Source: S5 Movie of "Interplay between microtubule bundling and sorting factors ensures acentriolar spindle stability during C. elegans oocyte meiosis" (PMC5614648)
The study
The authors use RNAi to deplete KLP-15 and KLP-16, two nearly identical minus-end-directed kinesins of the kinesin-14 family, and examine spindles in oocyte meiosis, where there are no centrioles, and in embryonic mitosis, where centriole-containing centrosomes are present.

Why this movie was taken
It is the mitotic part of the description of the depletion. It shows a klp-15/16(RNAi) embryo expressing GFP::tubulin (microtubules) and GFP::histone (chromosomes). Both markers carry GFP, so they share one signal, shown in greyscale in a single panel. A yellow asterisk marks the mitotically dividing cell; it is at the same image position in the first and last frames. Other cells are also in view and are not labelled. The printed clock runs from 00:00 to 40:10, apparently min:s, which over 242 frames gives about 10 s per frame. Scale bar 10 µm. The microscope used for this movie is not stated.

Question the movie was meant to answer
What do the spindle and chromosomes of a mitotically dividing cell look like over time after klp-15/16 RNAi?

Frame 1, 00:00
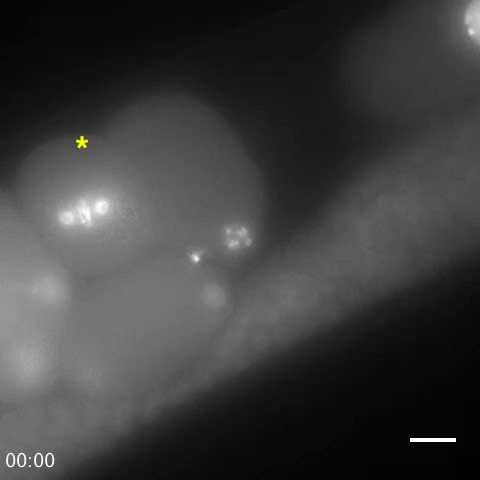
The starred cell is an early *C. elegans* blastomere already in mitosis, around metaphase or the first moments of anaphase. Its two centrosomes, each a centriole pair surrounded by microtubule-nucleating material, form compact GFP::tubulin-rich poles roughly 8 µm apart. Between them the chromosomes, marked by GFP::histone, form a plate across the spindle axis. The plate looks split into closely spaced parallel lines, which may be sister chromatids starting to part, but histone and tubulin share one signal, so kinetochore microtubules could contribute.

Normally, centrosomal microtubules capture the holocentric chromosomes along their length, align them, and then draw the sisters apart. Kinesin-14 motors can crosslink microtubules and move toward their minus ends, helping to bundle and organize them. Oocytes lack centrosomes, so their spindles may lean more heavily on such motors. The test here is whether centrosomes let a mitotic cell build and use a spindle with KLP-15/16 depleted. So far it has two distinct poles and an ordered plate, although its assembly happened before filming.

Nearby, a cluster of separate bright bodies is probably condensed chromosomes, and a small focus with short rays could be an aster or meiotic remnant. Neither can be identified from one frame.

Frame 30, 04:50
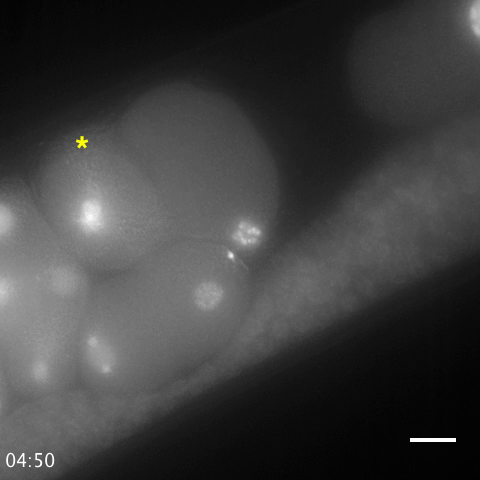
The starred cell enters anaphase and parts its sister chromosomes on a spindle that turns steeply as it elongates. The plate holds until about 01:40. From 01:50 it splits into two bands, about 3 µm apart at 02:00 and 6 µm by 02:30, while the poles spread from about 8 to 15 µm. A split this abrupt fits separase cutting cohesin, and no chromosome is seen lagging in the gap. The axis swings by well over 60°, most of it in the same minute. Cortical dynein pulling on astral microtubules commonly rotates spindles in early embryos, though embryo movement could contribute here, and tilt could exaggerate the change in length. After about 02:50 the far sister set and its pole fade out of focus, and by 04:50 the near pole and its chromosomes form one compact mass, a daughter set beside its centrosome. No furrow is clear.

The cell below is probably a one-cell embryo, because two nuclei come into view near its opposite ends. One gains bright foci at opposite sides, consistent with sperm-derived centrosomes, and the other looks grainier, perhaps from chromosome condensation. The small focus lies at the cell boundary near the grainy nucleus with a thin filament, which fits a polar body or meiotic remnant.

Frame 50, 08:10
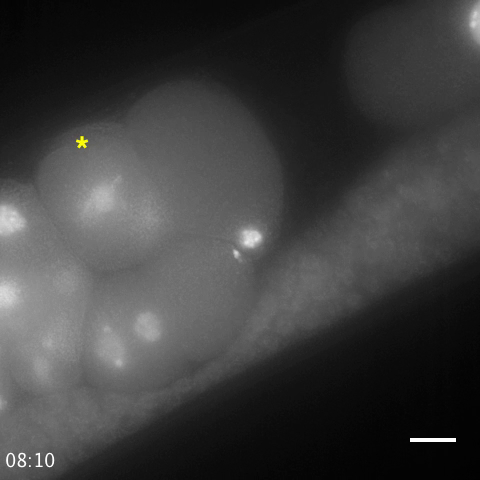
The lower one-cell embryo is moving its maternal pronucleus to the paternal one. The grainy nucleus barely moves until about 06:00, then accelerates, covering roughly 15 µm overall and nearly touching the nucleus with two polar foci, which would be the sperm-derived pronucleus and its centrosomes. In other zygotes, dynein on the maternal envelope walks along microtubules from those centrosomes; that pathway apparently still works after klp-15/16 RNAi. The small focus near the starting point therefore stays best read as a polar body or meiotic remnant.

The chromosome cluster at the edge of the large upper cell gathers into a compact mass, possibly meiotic chromosomes drawn together.

In the starred cell, the near daughter set dims and loosens, as expected in telophase, and a thin oblique bar now runs from it along the axis on which the sisters parted. This is probably a bundle of spindle midzone microtubules left between the two sets. A speckled patch to one side may be an out-of-focus aster. The far daughter set stays out of focus and no furrow is visible, so the end of this division cannot be followed.

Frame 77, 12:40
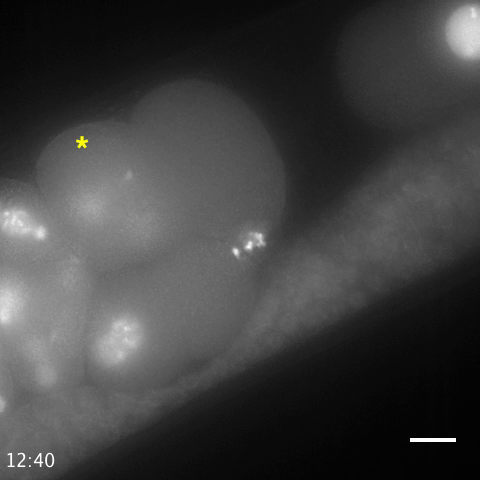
The lower zygote's two pronuclei have met and are preparing for a shared first mitosis. They touch by 09:00, with the two centrosomal foci near opposite ends of the groove between them, strengthening the pronuclear reading. The pair stays together, and from about 11:10 chromatin sharpens into bright threads, best explained by condensin compacting the chromosomes. Pronuclear meeting and entry into prophase therefore occur here after klp-15/16 RNAi, although no spindle has yet formed.

In the starred cell, the chromosome mass rounds by about 10:20, then fades, perhaps as a daughter nucleus re-forms while leaving focus. The oblique bar is separate: it shortens to a dot beside the boundary with the large upper cell, suggesting midzone microtubules compacting into a midbody. However, no furrow was followed.

In that upper cell, the putative meiotic mass loosens into several bodies as its surrounding haze fades, possibly from spindle microtubule loss or defocus.

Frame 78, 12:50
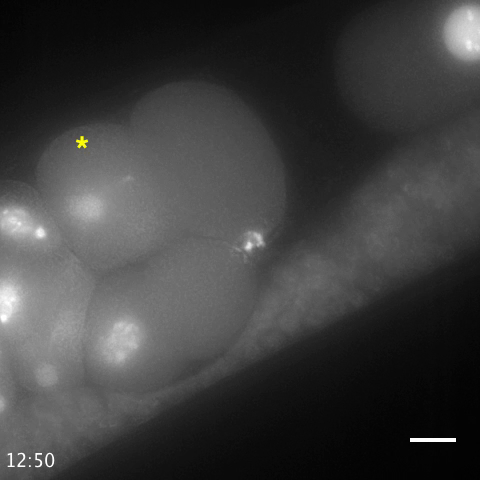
The cells probably made little progress in these 10 s. Nuclei in several separate cells sharpen or change texture together, which points to a shift in focal depth rather than biology, but the new plane is informative.

In the starred cell, the faint patch resolves into a smooth, rounded body about 7 µm across. This fits a daughter nucleus whose chromatin has decondensed after mitosis, and shows that the fading I reported was at least partly defocus. A second, fainter patch is lost, so a sister nucleus at another depth remains only a guess. The presumed midbody persists as a short streak.

The joined pronuclei of the zygote keep their threadlike chromatin, still in prophase with no spindle. The putative meiotic chromosomes keep their loosened arrangement. The separate small focus beside them, the probable polar body of the zygote, drops out of the plane, and fine filaments, probably microtubules, appear in its place along the zygote's edge. These filaments therefore belong beside that focus and are not evidence of a spindle around the meiotic chromosomes.

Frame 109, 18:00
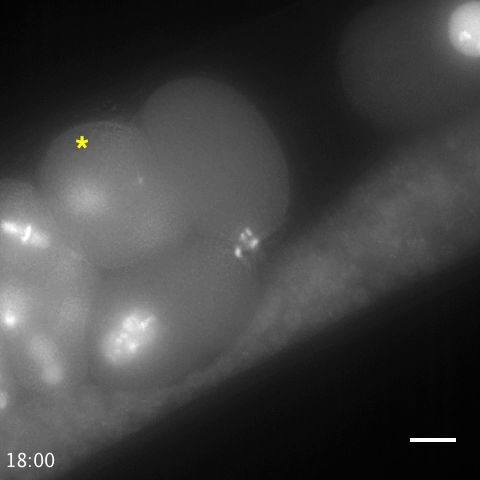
A blastomere bordering the starred cell builds a mitotic spindle from the start, the step missed in the starred cell. At 12:50 its chromatin is threadlike beside a bright focus, probably a centrosome. By 14:30 the threads loosen into separate chromosomes, and at 15:10 a few lie near that focus, suggesting nuclear envelope breakdown and microtubule capture. By 15:30 they form a loose plate and by 16:00 a thin one between two microtubule-rich poles, still unseparated at 18:00. Congression thus takes only a minute or two, so centrosomes and kinetochores probably suffice to organize a bipolar spindle with little KLP-15/16, assuming depletion is effective in this cell.

The zygote's joined chromatin elongates as thicker chromosomes and a brighter halo appear, perhaps tubulin accumulating near breakdown, but no plate has formed. In contrast, the putative meiotic chromosomes shift between spread and clustered arrangements without a clear bipolar spindle around them.

The starred cell keeps its diffuse nuclear patch and presumed midbody; a faint second patch reappears, but still cannot be identified as a sister nucleus.

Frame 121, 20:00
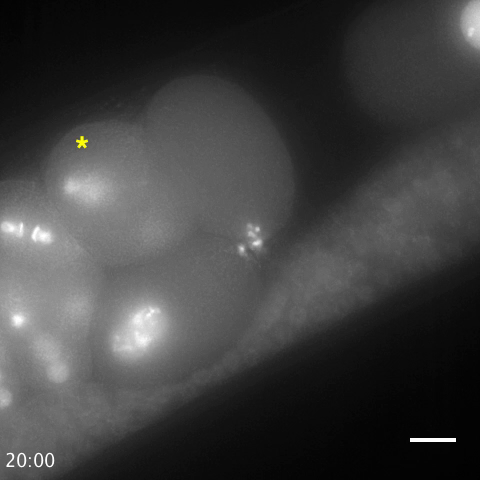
The blastomere bordering the starred cell enters anaphase and segregates its chromosomes on the spindle it built. Its plate stays tight until about 19:20, roughly three minutes after aligning; by 19:40 it splits into two parallel lines, and by 20:00 the sister sets are about 3 µm apart. Such an abrupt, whole-plate split suggests that separase has cut cohesin once the spindle checkpoint was satisfied. No chromosome lags visibly between the sets. This is the clearest evidence so far that a centrosomal spindle can align and part sisters after klp-15/16 RNAi, though completion and cytokinesis remain to be seen.

In the starred cell, the diffuse nucleus brightens, with a brighter spot at one end, perhaps a centrosome, although refocusing could contribute. The presumed midbody fades, and a fainter second patch persists.

The zygote's joined pronuclei stay an oval of condensed threads without a plate, so my suggestion of imminent envelope breakdown was premature. The putative meiotic chromosomes remain a loose cluster, showing no anaphase.

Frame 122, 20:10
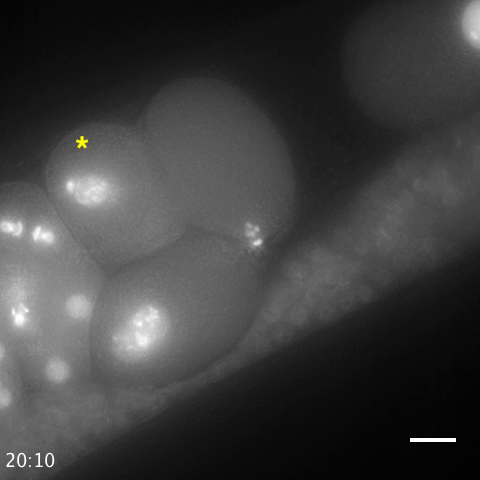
The cells advance little in these 10 s. Nuclei and cell borders sharpen together in several cells, so most of the change is a new focal plane, but that plane stages the cells better.

The starred cell's nucleus now has granular, partly threadlike chromatin with a compact focus at one end. That focus is probably a centrosome, and the texture hints that the chromatin is condensing for another mitosis, although finer focus could reveal the same texture without any change.

In the bordering blastomere, the sister sets move apart by roughly another half micrometre, still as coherent bars with nothing visibly lagging. The poles barely separate, so chromosome-to-pole movement may contribute, but the step is near the measurement limit.

Below it, another cell's bright focus resolves into a focus with short bodies clustered on one side, resembling the earlier prometaphase arrangement; two nearby nuclei are smooth and round, as in interphase.

The zygote remains in prophase. The small focus at its edge, probably a polar body, disappears through defocus, while the putative meiotic chromosomes beside it stay in view.

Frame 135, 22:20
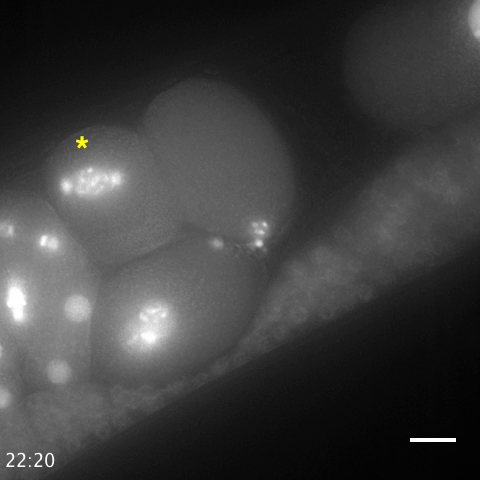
The cell beside the asterisk, presumably a daughter of the first division, is preparing another mitosis, so the granular chromatin at 20:10 was indeed condensing. One centrosome marks one end of the nucleus at first. From about 21:40 the chromatin resolves into separate clumps and a second pole emerges opposite, leaving two foci about 11 µm apart at 22:20. The second centrosome may have come into focus rather than arrived. The chromatin still fills an oval between the foci, as in prophase, and paired centrosomes can apparently still set two poles after klp-15/16 RNAi.

In the bordering blastomere, the sister sets part from about 4 to 7.5 µm with no visible laggard, each beside its pole, consistent with late anaphase. No furrow is clear. In the cell below, scattered chromosomes become a dense, elongated mass by 21:20, probably gathering between two poles.

The zygote's chromosomes look thicker and more distinct, but no plate has formed, and envelope breakdown remains uncertain. The putative meiotic chromosomes stay clustered without clear segregation.

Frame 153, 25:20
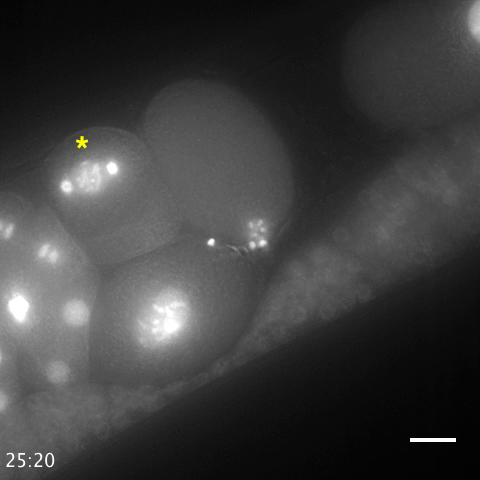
The starred cell is maturing its centrosomes, but it has not yet assembled a working spindle. Both foci become brighter and rounder, probably as pericentriolar material recruits more γ-tubulin and nucleates more microtubules. They stay about 11 µm apart while their axis turns by roughly 10°. The chromatin between them remains speckled and confined to a rounded area, with no plate after three minutes, so this is late prophase, probably before envelope breakdown. A faint curved border now separates the starred cell from another cell lying against the zygote. That neighbour could be the sister from the first division, in which case cytokinesis was completed out of view.

In the bordering blastomere, the sister sets now lie about 9 µm apart as compact doublets, perhaps each a chromosome set beside its centrosome. This fits telophase, though no furrow is visible. The dense mass in the cell below elongates, tilts and then shortens without splitting, more like a reorienting spindle than anaphase.

The zygote's chromosomes splay as thick rods in a larger tubulin-rich halo, still unaligned. The putative meiotic bodies spread and resolve more clearly, but focus also sharpens there, and they show no directed segregation.

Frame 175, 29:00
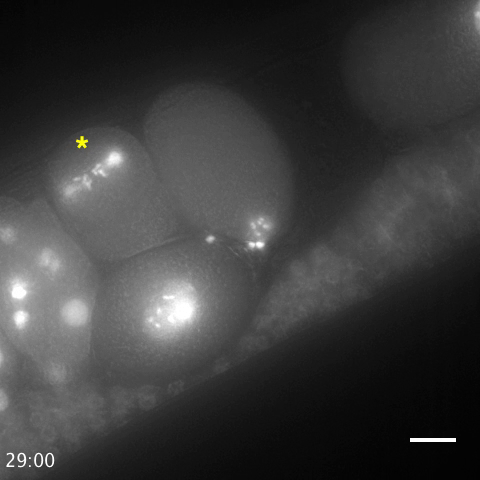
The starred cell moves from late prophase towards prometaphase, and its nuclear envelope has probably broken down. Until about 27:10 its chromatin stays in a rounded territory between the centrosomes. By 27:50 it resolves into roughly a dozen short rods, close to the diploid twelve, and by 29:00 these lie strung along the pole-to-pole axis, probably as microtubules capture them. They have not congressed into a plate. The poles are now about 12 µm apart, their axis is still turning, and the one farther from the large upper cell blurs, probably partly from defocus.

The cell below, whose spindle had been reorienting, now enters anaphase. Its dense mass elongates by 27:00, splits at 27:20, and the two bodies reach about 6 µm apart with no visible laggard, another apparent segregation after klp-15/16 RNAi. In the bordering blastomere, the separated doublets soften, consistent with decondensing daughter chromatin, though focus may contribute.

The zygote's chromosomes remain scattered around one dominant tubulin-rich pole; its partner may lie at another depth. The putative meiotic chromosomes stay clustered without directed segregation.

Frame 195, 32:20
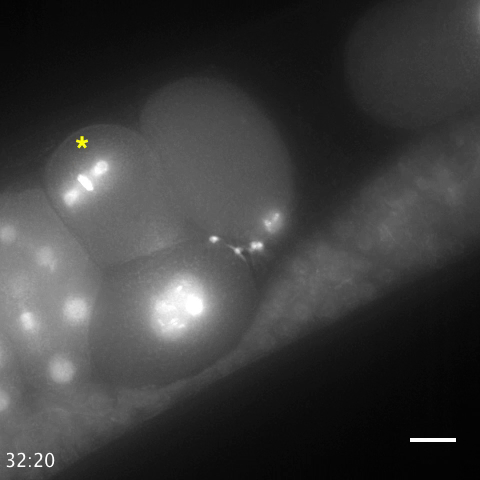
The starred cell completes prometaphase and reaches metaphase. Its strung-out chromosomes gather mid-spindle by 29:20, with a few trailing at 29:30, and form a thin bar by 29:50. From about 30:50 the bar at times resolves as two closely spaced lines, probably paired sister chromatids facing opposite poles, but these do not move apart by 32:20. Congression from the strung-out state takes only about a minute, so with little KLP-15/16 the centrosomes and kinetochores apparently still align chromosomes in this followed cell. The poles draw in from about 12 to 9 µm as the chromosomes gather, then hold near 9–10 µm, probably because attached kinetochore microtubules resist outward pull, though tilt could contribute.

The cell below shows no further separation: its daughter sets stay about 6 µm apart and dim, and one nearly vanishes as focus shifts.

The zygote's chromosomes still surround one dominant pole without a plate, inside a brighter, rounder tubulin-rich region. Either assembly is slow or the spindle is viewed nearly end-on.

The putative meiotic cluster compacts around 30:40 and lies farther from the boundary doublet, which could be polar-body chromatin instead. No anaphase is evident.

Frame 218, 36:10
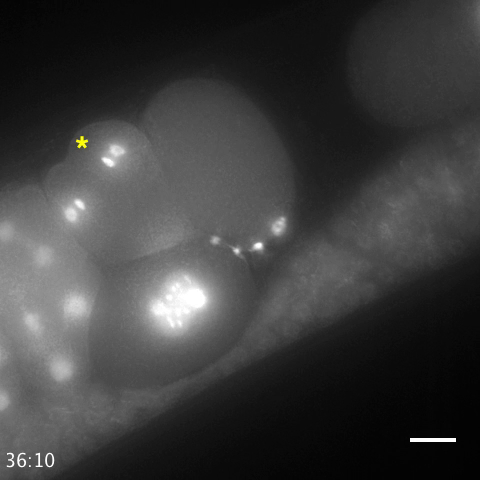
The starred cell carries out anaphase and begins cytokinesis, and this time the whole segregation stays in focus. Its plate splits at 32:50 into two straight, parallel sister sets. These move about 8 µm apart by 33:40 and about 11 µm by 36:10, fast and then slow, with no visible laggard or bridge. The poles separate from about 9 to 17 µm while each chromosome set closes on its pole only from about 4.4 to 3 µm, so spindle elongation (anaphase B) does most of the work, probably through dynein pulling on astral microtubules. Early C. elegans divisions are known to rely mainly on this, with anaphase A contributing more as cells get smaller [PMC12621997]. From about 35:20 the outer surface indents between the sets, presumably by actomyosin contraction; the furrow is visible on only one side and remains incomplete. The centrosome nearer the large upper cell broadens, perhaps as its material begins to disperse.

In the zygote, distinct chromosomes stay scattered, but a weaker focus about 8 µm from the dominant pole may be its partner. No plate forms, so congression seems much slower here, for reasons this movie cannot establish.

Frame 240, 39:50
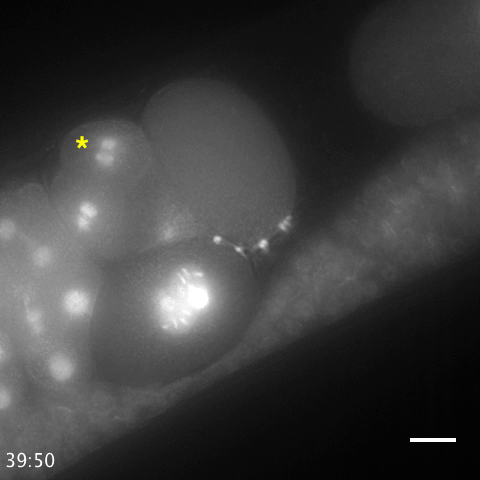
The starred cell moves through telophase, rebuilding two daughter nuclei while its furrow persists and deepens. Both chromosome sets thicken from sharp bars into softer, dimmer ovals, as expected when condensin and Cdk1 activity fall and chromatin relaxes, although defocus may add to the softening. Their centrosomes stay beside them but weaken, probably as pericentriolar material disperses. The sets lie only slightly farther apart, about 12 µm, so spindle elongation is nearly over, while their axis turns by roughly 15°. The notch in the outer surface deepens by about 1 µm until roughly 38:10 and then holds, so the outline becomes two-lobed. The daughter nearer the large upper cell also gains a rounded border on its other flank. Cytokinesis is therefore well advanced, but no complete membrane can be traced between the daughters.

In the zygote, chromosome rods keep changing position or focus. By 39:50 several lie on opposite flanks between the dominant pole and its weaker, possible partner, hinting at early congression, but no plate has formed.

Just above the zygote, a hazy patch condenses into a faint focus, possibly an aster. The putative meiotic mass resolves into several bodies without directed segregation.

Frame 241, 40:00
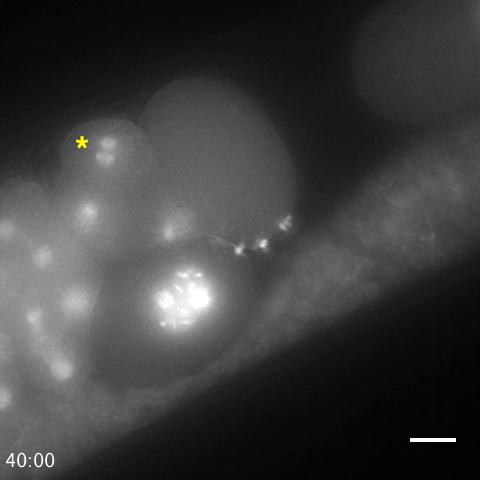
The cells probably advance little in these 10 s. Structures sharpen in some cells while they blur or vanish in others, so most of the change is a new focal plane, but that plane clarifies the zygote. Its weaker focus now resolves as a compact, round second pole about 7 µm from the dominant one. This supports two centrosomes nucleating microtubules, and therefore a bipolar arrangement after klp-15/16 RNAi. Chromosome rods still lie on both flanks, with at least one between the poles; no plate has formed.

In the starred cell, one daughter shows a round body, probably its centrosome, beside an oval chromatin mass. The other daughter's doublet blurs into haze, too abruptly to be read as decondensation. The furrow notch is unchanged.

The patch above the zygote, which I called a possible aster, now looks more like a diffuse nucleus with a centrosome at its edge, so it probably belongs to the other cell bordering the starred cell. One of the bright bodies along the zygote's upper border drops from view, leaving fine filaments, perhaps microtubules, that lead to a star-shaped focus. These bodies are separate from the meiotic cluster.

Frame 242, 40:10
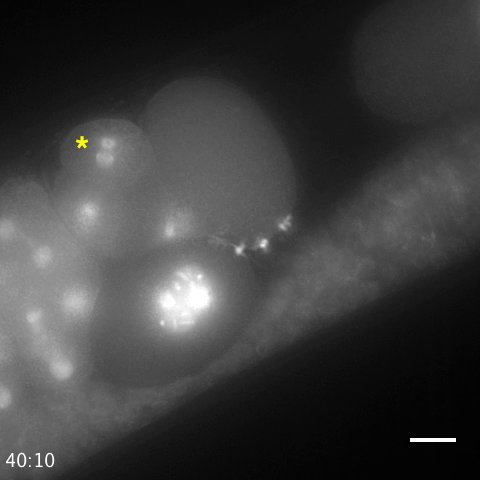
The zygote's chromosomes are still being jostled around two poles rather than aligned. Several rods change apparent length or angle in 10 s, and the one between the poles shortens to a dot, probably turned end-on or moved out of the focal plane. The poles stay about 7 µm apart, supporting a bipolar arrangement, but chromosomes remain on both flanks with no plate, so my hint of early congression gains no support.

In the starred cell, the in-focus daughter's chromatin looks slightly notched on the side facing its probable centrosome, as if the re-forming nucleus curves around it. The other daughter remains hazy. The furrow still notches the surface between the two rounded daughters when the movie ends, but its completion cannot be seen.

The putative meiotic chromosomes stay clustered at the edge of the upper cell with no organized spindle, apart from the bright bodies and filaments along the zygote's border. By contrast, the starred cell aligned and segregated its chromosomes on a two-pole spindle after klp-15/16 RNAi. Centrosomes may therefore compensate in mitosis, but depletion was not measured here and no control is shown.

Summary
In embryonic mitosis, two centrosomes nucleate microtubules that capture, align and separate holocentric chromosomes. At 00:00 the starred cell already has two poles and an ordered plate. Its sisters part from 01:50 and are about 6 µm apart by 02:30, while the spindle turns steeply and then leaves focus. A nearby blastomere assembles a plate by about 16:00 and separates its sisters at 19:40, and another cell beside it appears to enter anaphase at 27:20.

By 22:20 the chromatin of the cell beside the asterisk, presumably a daughter of the first division, is condensing between two centrosomes. Its chromosomes become individually visible at 27:50, probably after envelope breakdown, and form a thin plate by 29:50. Anaphase begins at 32:50. The sister sets separate to about 11 µm by 36:10, mostly as the poles move apart, and soften into probable daughter nuclei by 40:10. A furrow appears at about 35:20, deepens and persists, but its completion is not seen.

In the lower zygote the pronuclei meet by 09:00 and chromosomes condense, but they remain scattered around two poles at the end. Putative meiotic chromosomes at the edge of the large upper cell gather and loosen as one cluster without an organized bipolar spindle.

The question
After klp-15/16 RNAi, the starred cell has a compact two-pole spindle and aligns its chromosomes into a straight plate (00:00 and, most clearly, 29:50–32:20). In both divisions the sisters part as coherent sets with no visible laggard. The first is seen only through early anaphase (01:50–02:40); the later one is followed throughout, without a bridge (32:50–36:10), to probable re-formed nuclei and an advancing furrow (40:10). The movie answers the descriptive question clearly for the later division and partly for the first. It suggests that centrosomal mitosis tolerates the depletion. It cannot exclude subtle defects, because depletion was not measured, no mitotic control is shown, and the two markers share one signal.

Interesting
1. The zygote's chromosomes stay unaligned from about 25:20 to 40:10, while the starred cell goes from strung-out chromosomes to a thin plate in about one minute. Extra or abnormal chromosomes after faulty meiosis, checkpoint delay or imaging stress could explain this. I am confident there is no visible plate, but unsure of the cause. Chromosome counts, control RNAi and checkpoint removal would help.

2. The starred cell's anaphase and that of its probable daughter lie 31 minutes apart (01:50 and 32:50), and late prophase lasts several minutes, which seems slow for an early blastomere. Anaesthesia, low oxygen, light damage or RNAi could contribute. The interval is well measured, but that it is abnormally long is only a moderate-confidence judgement. Matched controls and lower light doses would test it.

3. A row of bright bodies with fine filaments forms along the zygote's upper border (32:20, 40:10), separate from the meiotic cluster in the upper cell. They could be polar-body chromatin or, where they lie between embryos, sperm nuclei. The cluster itself resembles the oocytes in the study's other movies of this RNAi, whose chromosomes stay grouped in a diffuse microtubule mass at the cell edge. My confidence is low for the border bodies. Separate-colour histone and tubulin, plus a membrane marker and z-stacks, could distinguish these.

